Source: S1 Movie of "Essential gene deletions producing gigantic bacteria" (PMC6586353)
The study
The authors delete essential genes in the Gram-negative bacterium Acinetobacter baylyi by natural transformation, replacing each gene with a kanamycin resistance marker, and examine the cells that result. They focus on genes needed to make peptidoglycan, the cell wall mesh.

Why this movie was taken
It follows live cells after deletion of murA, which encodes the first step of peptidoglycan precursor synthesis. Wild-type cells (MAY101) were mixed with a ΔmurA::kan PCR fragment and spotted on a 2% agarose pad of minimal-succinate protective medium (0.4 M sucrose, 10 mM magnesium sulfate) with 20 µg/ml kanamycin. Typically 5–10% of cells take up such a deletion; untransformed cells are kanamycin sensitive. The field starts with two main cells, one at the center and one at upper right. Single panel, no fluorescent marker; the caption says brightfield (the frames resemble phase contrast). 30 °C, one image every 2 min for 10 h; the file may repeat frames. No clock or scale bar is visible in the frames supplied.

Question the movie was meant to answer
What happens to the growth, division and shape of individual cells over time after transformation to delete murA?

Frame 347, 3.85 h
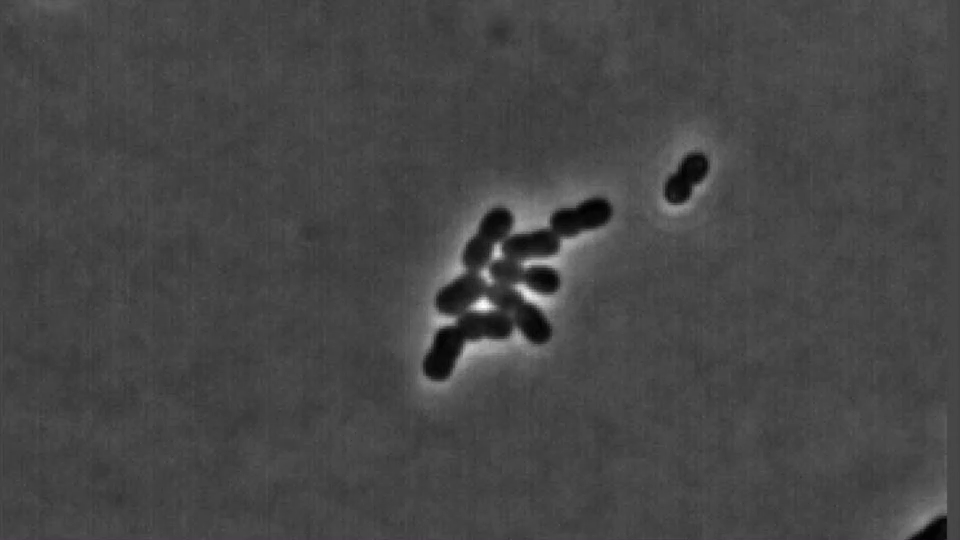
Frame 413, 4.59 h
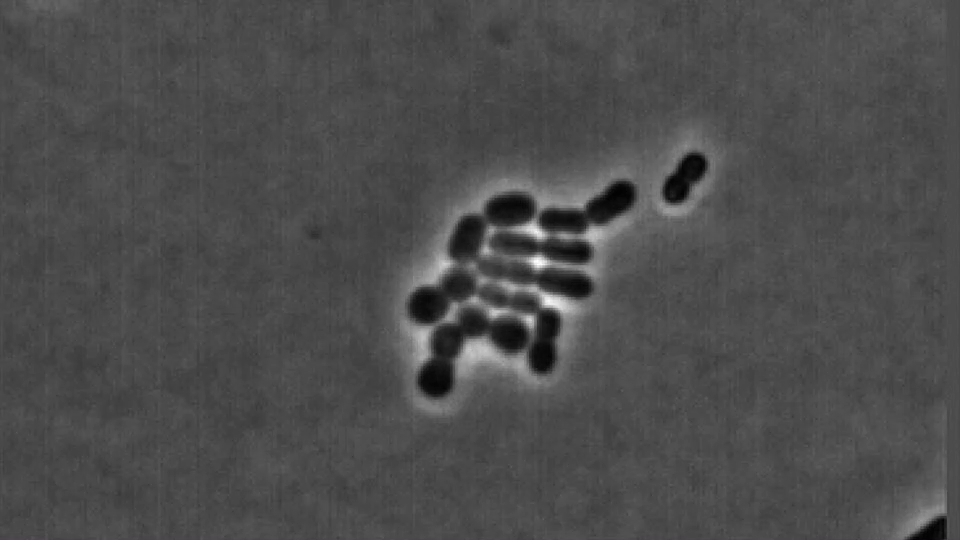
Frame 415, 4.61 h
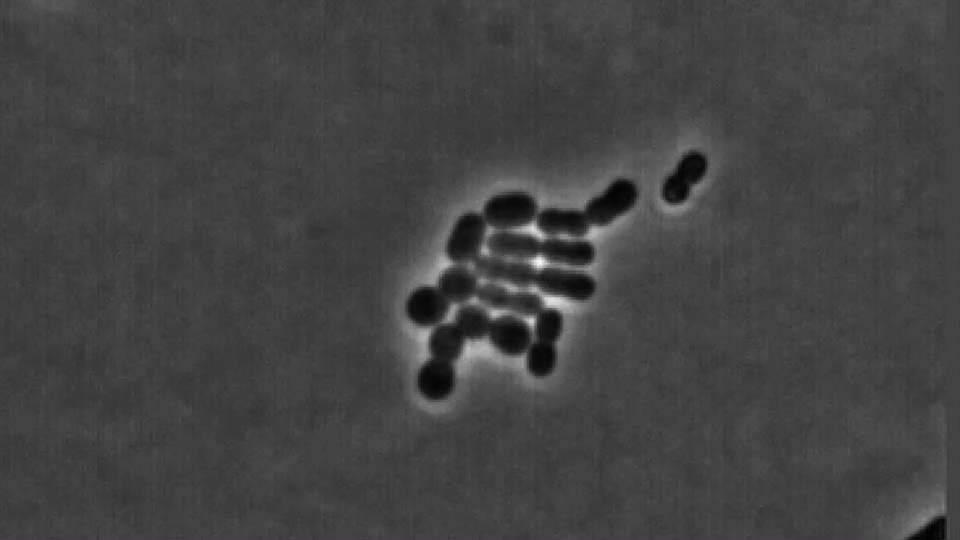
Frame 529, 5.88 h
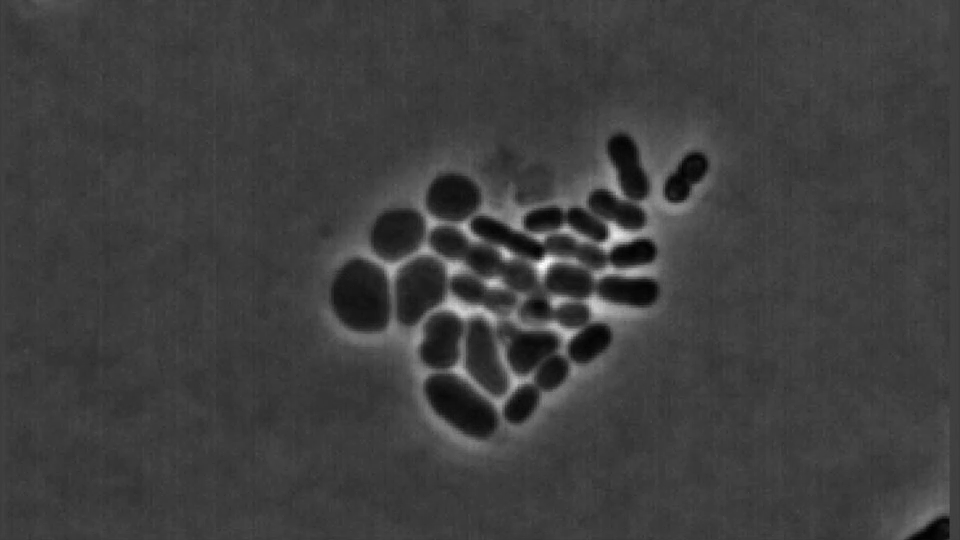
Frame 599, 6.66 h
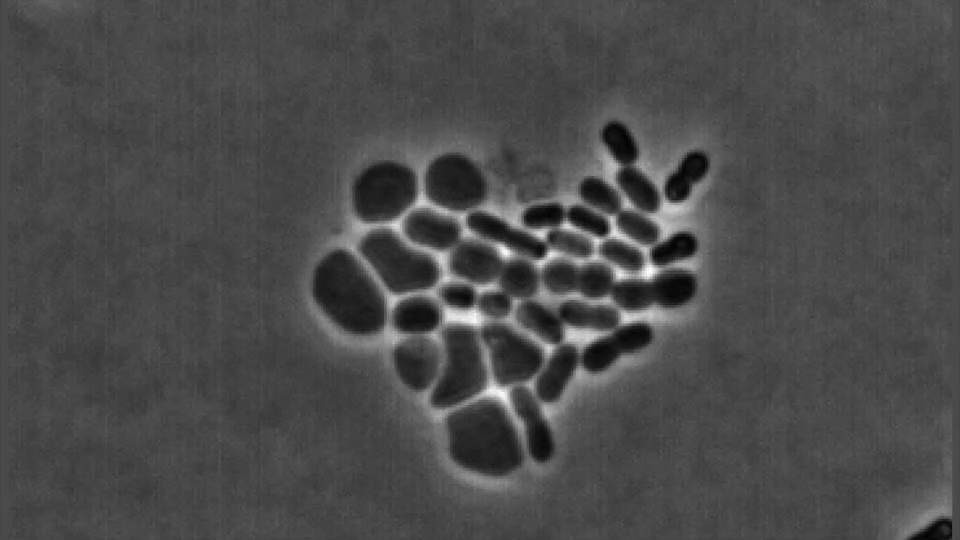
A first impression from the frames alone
Loss of rod form follows whole pedigree branches, in two waves each about three hours after the branch arose. Frames and earlier tracking: all descendants of one first-division daughter round between about 4.1 and 5.2 h. Descendants of just one of the eight cells present at 3.3 h round between about 5.9 and 6.8 h, and the three sister branches stay rods. Established: multiple chromosome copies, or recombination on one DNA strand, can delay the appearance of purely mutant cells, and a recessive loss shows only after the protein has run down. Inference: the two branches became purely mutant at different divisions, so the delay measures MurA depletion from the segregation event rather than from transformation. A lopsided MurA partition, or a duplication keeping both alleles in the rods, could also separate the branches.

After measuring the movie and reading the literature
Whole family branches lose shape, others stall
In one colony founded by a bacterium transformed to delete a cell-wall gene, two whole branches of the family tree swelled one after the other, each roughly three to four and a half hours after its founder was born, while the remaining rod-shaped branches slowed or stopped without swelling; passing mutant and normal gene copies to different daughters would produce this, but no cell was genotyped.

What could not be tested comes first: there is one colony, no second movie, no genotype and no reporter. The branch pattern is seen; its cause is inferred.

A single transformed cell at the centre founds the colony. I traced its pedigree by eye and with propagated clone labels, corrected where the first version leaked. The first division at about 0.7-1.0 h makes A and B. Of the 16 cells at about 4 h, the 8 of 8 in A swell in the first wave and 0 of 8 in B do. A's median width passes 1.25 times baseline at 4.7 h. The second wave is confined to 1 of B's 4 branches, B1a, born at 2.8-3.0 h; 7 of 7 width peaks exceed its baseline at 6.5 h. The other three branches never swell. The observation is confirmed.

The lag is less tidy than claimed. By relative width it is about 3.9 h for A and 3.3 h for B1a. But B1a started narrow, and at A's absolute width its lag is about 3.6-4.5 h. 'Similar' is safe; 'three hours' is not. Position alone does not explain the pattern, since B1a swells with rods on both sides.

The rods also slow by branch. From 3.6 to 8.1 h B2a, B2b and B1b expand 3.3-, 3.8- and 6.8-fold, so B1b gains about one more doubling. B1b parted from B1a one generation after B2 parted from B1, as expected if wild-type segregants dilute inherited kanamycin resistance. This weighs against a duplication keeping both alleles. It is weak evidence: the B2 branches are sisters, one B2a cell never divided and darkened, and B1b was slower early and still growing slightly at the end.

The paper anticipates the core idea. The Fig 3 and S1 Movie legends attribute normal-sized, presumably kanamycin-sensitive cells to transformants with several chromosome copies. I found no pedigree, waves, lag or branch-wise arrest there. Elsewhere the principle is established: effective polyploidy delays recessive phenotypes in E. coli (PMC5839593), and in transformed pneumococci one daughter line carries the gene while its sibling dilutes the product (PMC7350252; PMC7567608). This is a new case of a known kind.

The least ordinary feature is that A and B1a do not form one clade. By inference that needs two integrations or non-sister copy segregation. A fluorescent cassette, tagged MurA and many genotyped lineages would test it: swelling and rod arrest should both be timed from the division that separates the alleles.

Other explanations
1. Tandem duplication or stable diploid keeping both alleles in the rods: should be kanamycin resistant and keep growing (the paper reports fast-growing duplicated colonies at about 1e-6). B2a and B2b stop. B1b's residual growth does not exclude it for that branch alone. 0.04.
2. All cells deltamurA with lopsided MurA inheritance: predicts later swelling of rods; 0 of 21 rod outlines is a giant cell at 8.2 h and none by eye at 10 h. Growth arrest before swelling is not formally excluded. 0.08.
3. Position, crowding or pad heterogeneity: B1a swells between rod rows and B2b stops at the open edge. Crowding does narrow rods and shifts apparent onset. 0.04.
4. Tracking or display artefact: eye tracing and label propagation agree after leak correction. 0.02.
5. Rods stop for another reason (light, nutrient, contact, sickness of single cells such as the dark B2a rod): B1a and B1b grow on in the same colony, so a global cause is unlikely; a local one is not excluded. This would remove the added rod finding, not the two waves. 0.2 for the rod finding.

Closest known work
Nearest: PMC6586353 (source, opened): same movie; already proposes segregation of mutant and wild-type chromosomes to explain the rods. Left as new: only the pedigree pattern, the two waves with their lags, and the branch-wise slowing of rods, in one colony.
PMC5839593 (opened at passages): E. coli recombineering; single-cell YFP lineages fully, transiently or non-fluorescent; recessive mutations delayed 3-4 generations by effective polyploidy, sometimes plus protein turnover. Same principle; different organism, method, traits.
PMC7567608 (opened at passages): pneumococcus; one daughter lineage transformed, the other transiently carries the product; about 8% of events (6 of 76) show both daughters transformed. It cites Dalia and Dalia 2019 (V. cholerae), which I could not open. Same as the rod side; fluorescent marker, not essential-gene loss.
PMC7350252 (opened at passages): FtsZ-GFP fades in one sibling by dilution after heteroduplex resolution.
PMC7307788 (abstract only): models of polyploidy and dilution as delay mechanisms.

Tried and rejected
First clone propagation from frame 381 alone leaked from A1a into the left-hand B1a cell and lost B1b's inner cells; re-seeded at frames 381 and 521 (a check returned nothing). Clone-median width beyond about 7 h rejected because lysis and overlaps break outlines. Rod areas after frame 741 dropped because B1b has picked up a giant-cell outline by frame 801. The x1.4 threshold gives 5.86 h for A and 7.13 h for B1a, lags of about 5.0 and 4.3 h; not used for onset because it samples later growth, but it too gives lags that are similar and not three hours. Times to 90% of final area rejected as window-dependent. Literature searches for an A. baylyi single-cell segregation study found none, which is not proof of absence.

